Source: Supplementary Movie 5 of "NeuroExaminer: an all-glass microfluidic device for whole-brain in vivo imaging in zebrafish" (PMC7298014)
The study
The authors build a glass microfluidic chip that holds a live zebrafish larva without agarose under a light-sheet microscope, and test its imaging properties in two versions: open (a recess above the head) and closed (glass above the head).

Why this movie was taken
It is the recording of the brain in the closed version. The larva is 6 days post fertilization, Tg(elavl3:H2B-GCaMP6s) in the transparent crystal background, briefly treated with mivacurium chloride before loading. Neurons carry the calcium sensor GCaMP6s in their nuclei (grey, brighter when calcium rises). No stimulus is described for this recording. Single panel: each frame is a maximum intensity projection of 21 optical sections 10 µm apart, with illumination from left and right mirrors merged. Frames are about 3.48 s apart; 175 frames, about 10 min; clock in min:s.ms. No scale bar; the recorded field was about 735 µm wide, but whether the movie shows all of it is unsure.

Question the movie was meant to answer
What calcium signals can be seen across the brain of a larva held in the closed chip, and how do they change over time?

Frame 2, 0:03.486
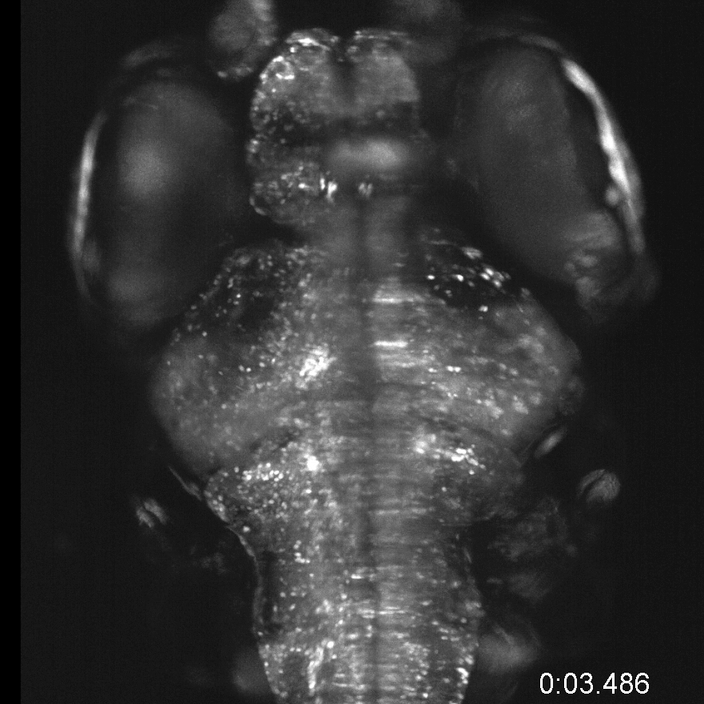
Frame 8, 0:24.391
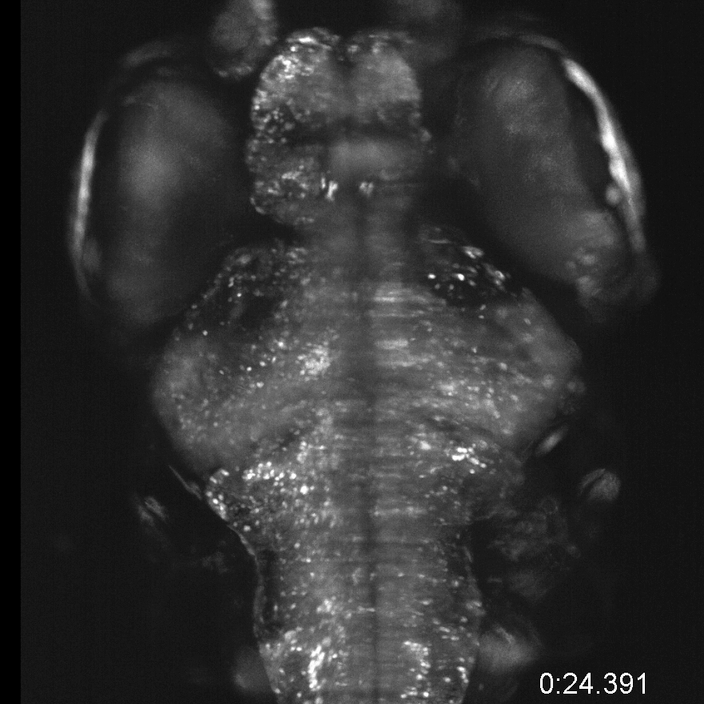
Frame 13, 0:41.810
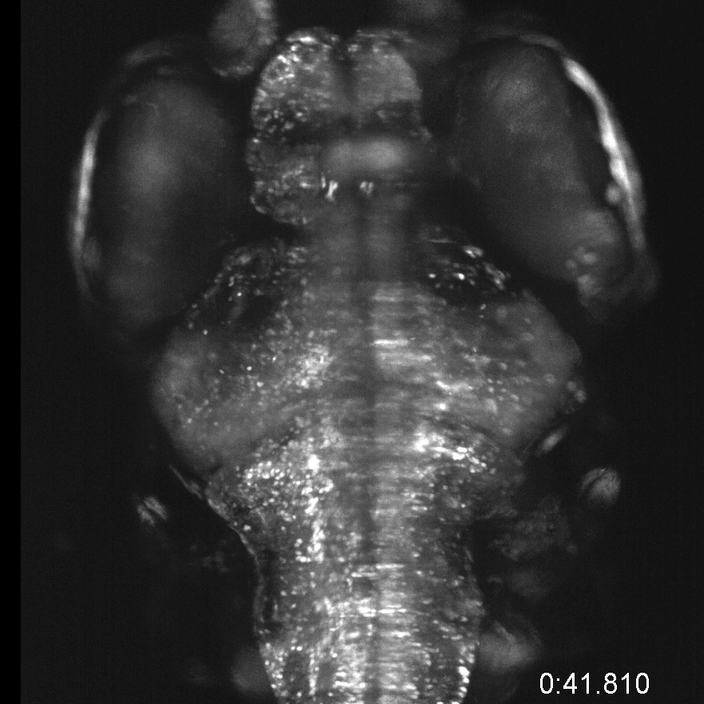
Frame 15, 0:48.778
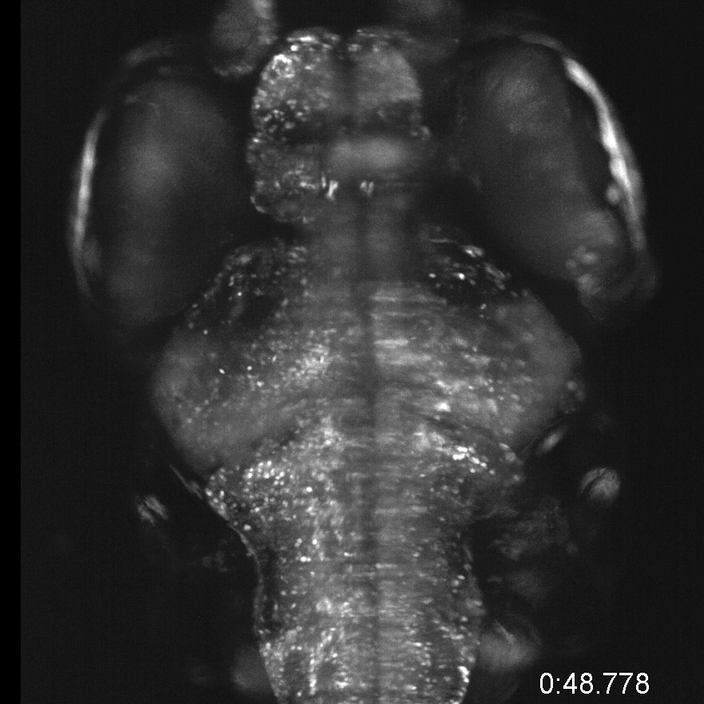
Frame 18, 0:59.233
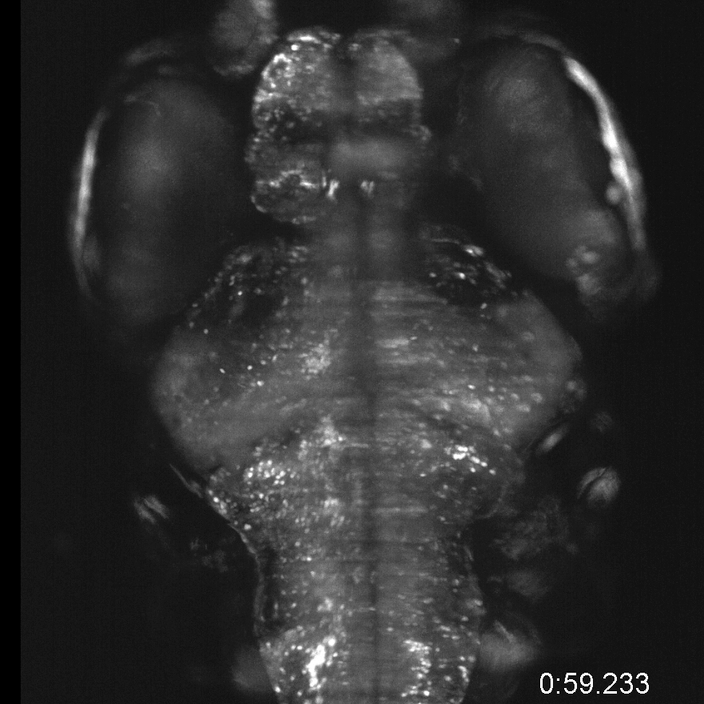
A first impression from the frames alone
The pacing of the bilateral hindbrain bouts outlives their recruitment. Frames: shared bouts recur from the first volumes. Recruitment then shrinks in order: the caudal midline weakens first, then the column, and the medial groups respond last (compare 0:42, 3:43, 4:35 and 5:27). In my notes the events stayed about 20-28 s apart while this happened, and after about 5:45 none gathered the network. Inference: a pacing source in or near the medial groups may lose its grip on its followers while still running. Swim-attempt state, arousal cycle and struggle against confinement are all possible. The background describes no stimulus or rhythm.

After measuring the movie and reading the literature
Fading hindbrain bursts: no pacer outliving its followers
In one larval zebrafish held in a glass chip, about a dozen bursts of activity on both sides of the hindbrain fade together and then stop, and the proposed stepwise loss of regions around a surviving pacemaker shows up in only 1 of the 11 events measured.

The claim of an ordered loss of recruitment around a surviving pacer fails its main test: the order caudal, then column, then medial holds strictly in 1 of the 11 events from frame 13 to 84. Three tests it would also need could not be made: a time lead of the medial groups (3.48 s per volume is too slow), nerve recording, and a sensitive search for medial events below about 15% of early size.

What is seen is clear. Twelve bursts by 4:50 light up both sides of the hindbrain, with cerebellum, tectum and a deep anterior spot, while the image does not jump. The separate depth sections show the same. They fade by about tenfold. Hindbrain decay times are 153-182 s, and one shared component carries 94.5% of the amplitude variance over 194 small areas, mostly from the large bursts. At 3:43 the medial groups are relatively the weakest. At 4:35 they are the strongest, as claimed.

Some evidence favours the reader. Caudal lies below medial in the last five of 13 events, and the caudal/column ratio falls (p 0.0006, uncorrected). Yet the caudal/medial trend is not significant (p 0.12), and the column exceeds medial in three of those five. A falling shared drive with unequal thresholds would be enough.

Nor was pacing shown to continue. Seven of 11 intervals lie within 20-28 s; then the series stops, with faint events after gaps of 136 and 77 s. No periodic series was found, at low power in the medial groups.

Two other recordings show shared bursts. Movie 9 has bursts 36-48 s apart that become smaller and closer; Movie 3 has a quiet stretch followed by renewed bursts. Neither shows the claimed order. I favour a widespread burst state that declines as a whole; that it is struggle or swimming, and why it fades, are untested.

One apparent residue, late left-right coupling of the medial groups, did not survive its control: the column pair is coupled more strongly, and in Movie 3's quiet stretch medial coupling is absent.

Fig. 2m of the paper shows one hindbrain cell with peaks that fit two of these bursts (my matching), described as resting activity. The nearest opened work, PMC4841782, maps spontaneous swim-linked hindbrain activity with nerve recordings. PMC5608914 describes an alternating oscillator, whereas these bursts are in phase. The bursts are a new case of a known kind.

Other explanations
1. Pacing source in or near the medial groups that keeps running while followers drop out (first reader): about 4%. For: frame 80 fits; caudal below medial in the last 5 events. Against: strict order in 1 of 11; medial weakest at frame 66; no late periodicity (low power); late left-right coupling is not special to the medial groups.
2. Falling common drive with a higher threshold in the caudal midline: about 20%, compatible with the best explanation. For: caudal/column ratio falls (p 0.0006). Against: through frame 66 that slope is less than half as steep; caudal/medial trend p 0.12.
3. Laser-onset habituation or wear-off of handling or mivacurium as the cause of fading: untested. For: eye signal declines from the start in Movies 3 and 5. Against as sole cause: bursts return late in Movie 3.
4. Drift, focus, bleaching: under 3% for the fading. Depth offset relative to reference 0-3 um; amplitudes fall by about 80-96% by frame 84 in every depth group; baselines fall modestly or rise.
5. The left-right alternating oscillator (HBO/ARTR): rejected for these in-phase events (r 0.97).

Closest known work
Nearest opened: PMC4841782 (passages read), whole-brain imaging of spontaneous fictive swimming. Same: larval zebrafish, spontaneous activity tied to swimming in anterior hindbrain, inferior olive, reticulospinal region, cerebellum and midbrain, some fish with long inactive periods. Differs: its ARTR is left-right antiphase and it has nerve recordings.
PMC5608914 (passages): hindbrain oscillator, mean period 20 s when driven by 10 s alternating stimulation. Same: time scale, hindbrain. Differs: alternating sides, gaze-linked.
PMC13104814 (passages, a check, preprint): struggle-then-pause swimming and about 18 s suppression periods in hypoxia. Same: motor activity with pauses. Differs: oxygen controlled, swims recorded.
PMC6134141, PMC12889612, PMC8966775: search entries only, not opened.
Left as new: only the description of a fading series of in-phase bursts in this public recording. None of the passages I read tests an orderly loss of recruitment; my search does not prove that no one has.

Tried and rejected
Tests the claim needs: (a) amplitude order per event, run, against (1 of 11); (b) interval kept while amplitude falls, run, only for frames 32-80; (c) hidden late periodic events, run, none found, low medial power; (d) a medial lead in time, not resolvable at 3.48 s; (e) nerve recording, other closed-chip larvae beyond Movie 9, not possible here.
Also run: residual motion (none at events), depth matching (small), decay fits, ratio permutations, spatial-template search (the medial-only and caudal-only versions gave no threshold and were not used). Late medial coupling first looked like a special core; the column control and Movie 3 removed that. Amplitude correlates with preceding interval (rho 0.67, p 0.03), not interpreted because both trend with time. Caudal lateral cells run opposite to the bursts (r -0.53), outside this claim.

